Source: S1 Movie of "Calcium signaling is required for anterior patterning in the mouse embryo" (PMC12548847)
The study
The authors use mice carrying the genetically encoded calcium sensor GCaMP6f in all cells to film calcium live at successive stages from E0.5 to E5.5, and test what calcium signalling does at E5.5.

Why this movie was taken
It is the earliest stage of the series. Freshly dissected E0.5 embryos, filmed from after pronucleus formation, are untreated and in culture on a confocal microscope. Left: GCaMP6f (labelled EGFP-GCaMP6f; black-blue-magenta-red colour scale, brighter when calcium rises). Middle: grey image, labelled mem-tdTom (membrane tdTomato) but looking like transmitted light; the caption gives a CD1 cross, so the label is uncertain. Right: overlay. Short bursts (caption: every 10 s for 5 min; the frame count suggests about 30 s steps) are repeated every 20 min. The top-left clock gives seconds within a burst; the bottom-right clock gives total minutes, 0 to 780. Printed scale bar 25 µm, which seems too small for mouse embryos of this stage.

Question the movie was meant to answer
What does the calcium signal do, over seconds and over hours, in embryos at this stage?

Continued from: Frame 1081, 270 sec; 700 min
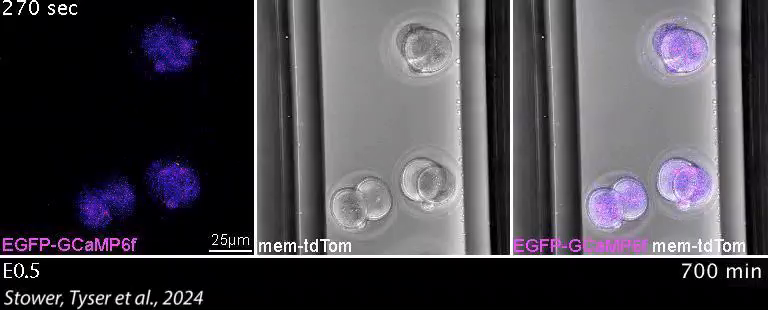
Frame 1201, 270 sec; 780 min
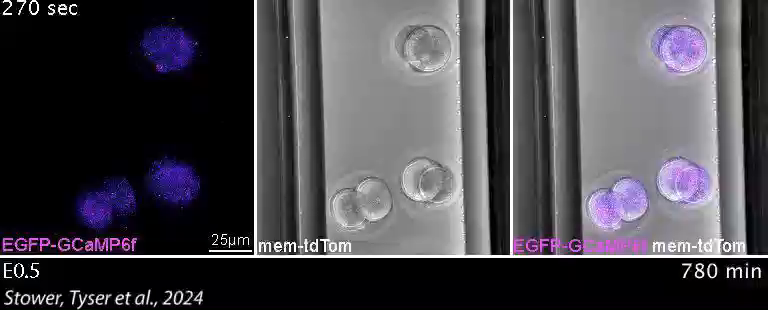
The embryos end the movie at calcium rest, with no whole-cell GCaMP6f spike between 700 and 780 min. The lower-left pair keeps a stronger signal in one daughter throughout, so that is a standing difference.

The upper embryo now looks like a smooth, round cell partly covering a darker rounded one. This favours an overlapping, perhaps unequal pair after a disordered cleavage, and weakens both fragmentation and failed division, although nuclei are still not visible. Its outline has calmed, probably as cortical contraction relaxed after cytokinesis.

The right-hand pair's small cleft body stays through 740 min and is gone by 760 min with little change in its daughters: a polar body rolling out of view, or a bleb drawn back.

Over 13 hours, then, calcium is mostly quiet, with one convincing global spike about two hours before that embryo cleaved. No spike was caught before or during the other divisions, but the gaps between bursts could hide some. Both of those zygotes did show a slow rise of about 15% over the hour or so before cleaving and a fall afterwards, which suggests a mitotic change in calcium or in how the cytoplasm holds the sensor.

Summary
The three zygotes keep cytosolic calcium mostly low while completing first interphase and cleaving. In mouse eggs generally, pumps hold calcium low, and PLCζ, the sperm factor that drives fertilisation spikes, is sequestered in pronuclei (PMC11442298); neither is visible here. All three begin as round, single cells with modest GCaMP6f signal. The right-hand zygote makes the only whole-cell spike, about 2.4-fold on the display scale, as the 260-min burst opens; it is over within about 30 sec. The signal then dips, returns to its pre-spike level by 280 min and becomes clumped. This cell furrows by 380 min and is two cells by 400 min. The lower-left zygote cleaves by 480 min. The upper one starts by 540 min, becomes lumpy and irregular, and ends as a probable overlapping pair whose nuclei cannot be seen. In the lower-left and upper zygotes, signal climbs about 14 to 17% over the hour or so before cleavage; in all three embryos it falls after furrowing begins. Probable actomyosin furrowing and later cortical relaxation explain the shape changes.

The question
The movie answers this partly. Over seconds, calcium is usually steady: the bursts show flicker, with one exception. That exception is the right-hand spike, in the image stamped 290 sec, 240 min (not shown again above) and gone at 10 sec, 260 min. The cells' granules show that this image really opens the 260-min burst, so the roughly 15-min gap hides the rise, while the fall is fast. The other zygotes changed by only about 2%, so it was not a shared illumination change. Over hours, the signal drifts down, with a slow rise before cleavage in two zygotes. The frames at 280 sec, 460 min and 250 sec, 540 min show cleavage without a spike. Calcium spikes are therefore sparse here, but the gaps could hide others. The slow rises may be calcium, pronuclear breakdown mixing the sensor, or changed shape or focus. No cause or function is tested.

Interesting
1. The right-hand zygote's spike came about 120 min before its furrow was seen. First mitosis lasts about 90 to 120 min (PMC5575289), and transients are known shortly after nuclear envelope breakdown (PMC11442298), so it may mark mitotic entry. The spike is near certain, its link to mitosis moderate at best (one cell). Test: film continuously with a chromatin marker, then buffer calcium with BAPTA at that stage.

2. The upper embryo's cleavage was disordered, yet its outline calmed within hours. A badly placed spindle or uneven cortical contraction could explain this, as could light stress. The disorder is clear; recovery into two nucleated cells is uncertain. Test: image chromosomes, membrane and myosin in three dimensions, with unilluminated controls.

3. GCaMP6f signal ends at about 55 to 75% of its starting strength on the display scale. Much of the loss comes within about an hour of each embryo's own cleavage, at different times, so steady bleaching or sensor loss alone cannot explain it. Lower calcium after mitosis, or smaller cells partly out of focus, could. The timing is fairly certain, its cause unknown. Test: add a calcium-insensitive reference protein or use a ratiometric sensor, in three dimensions.

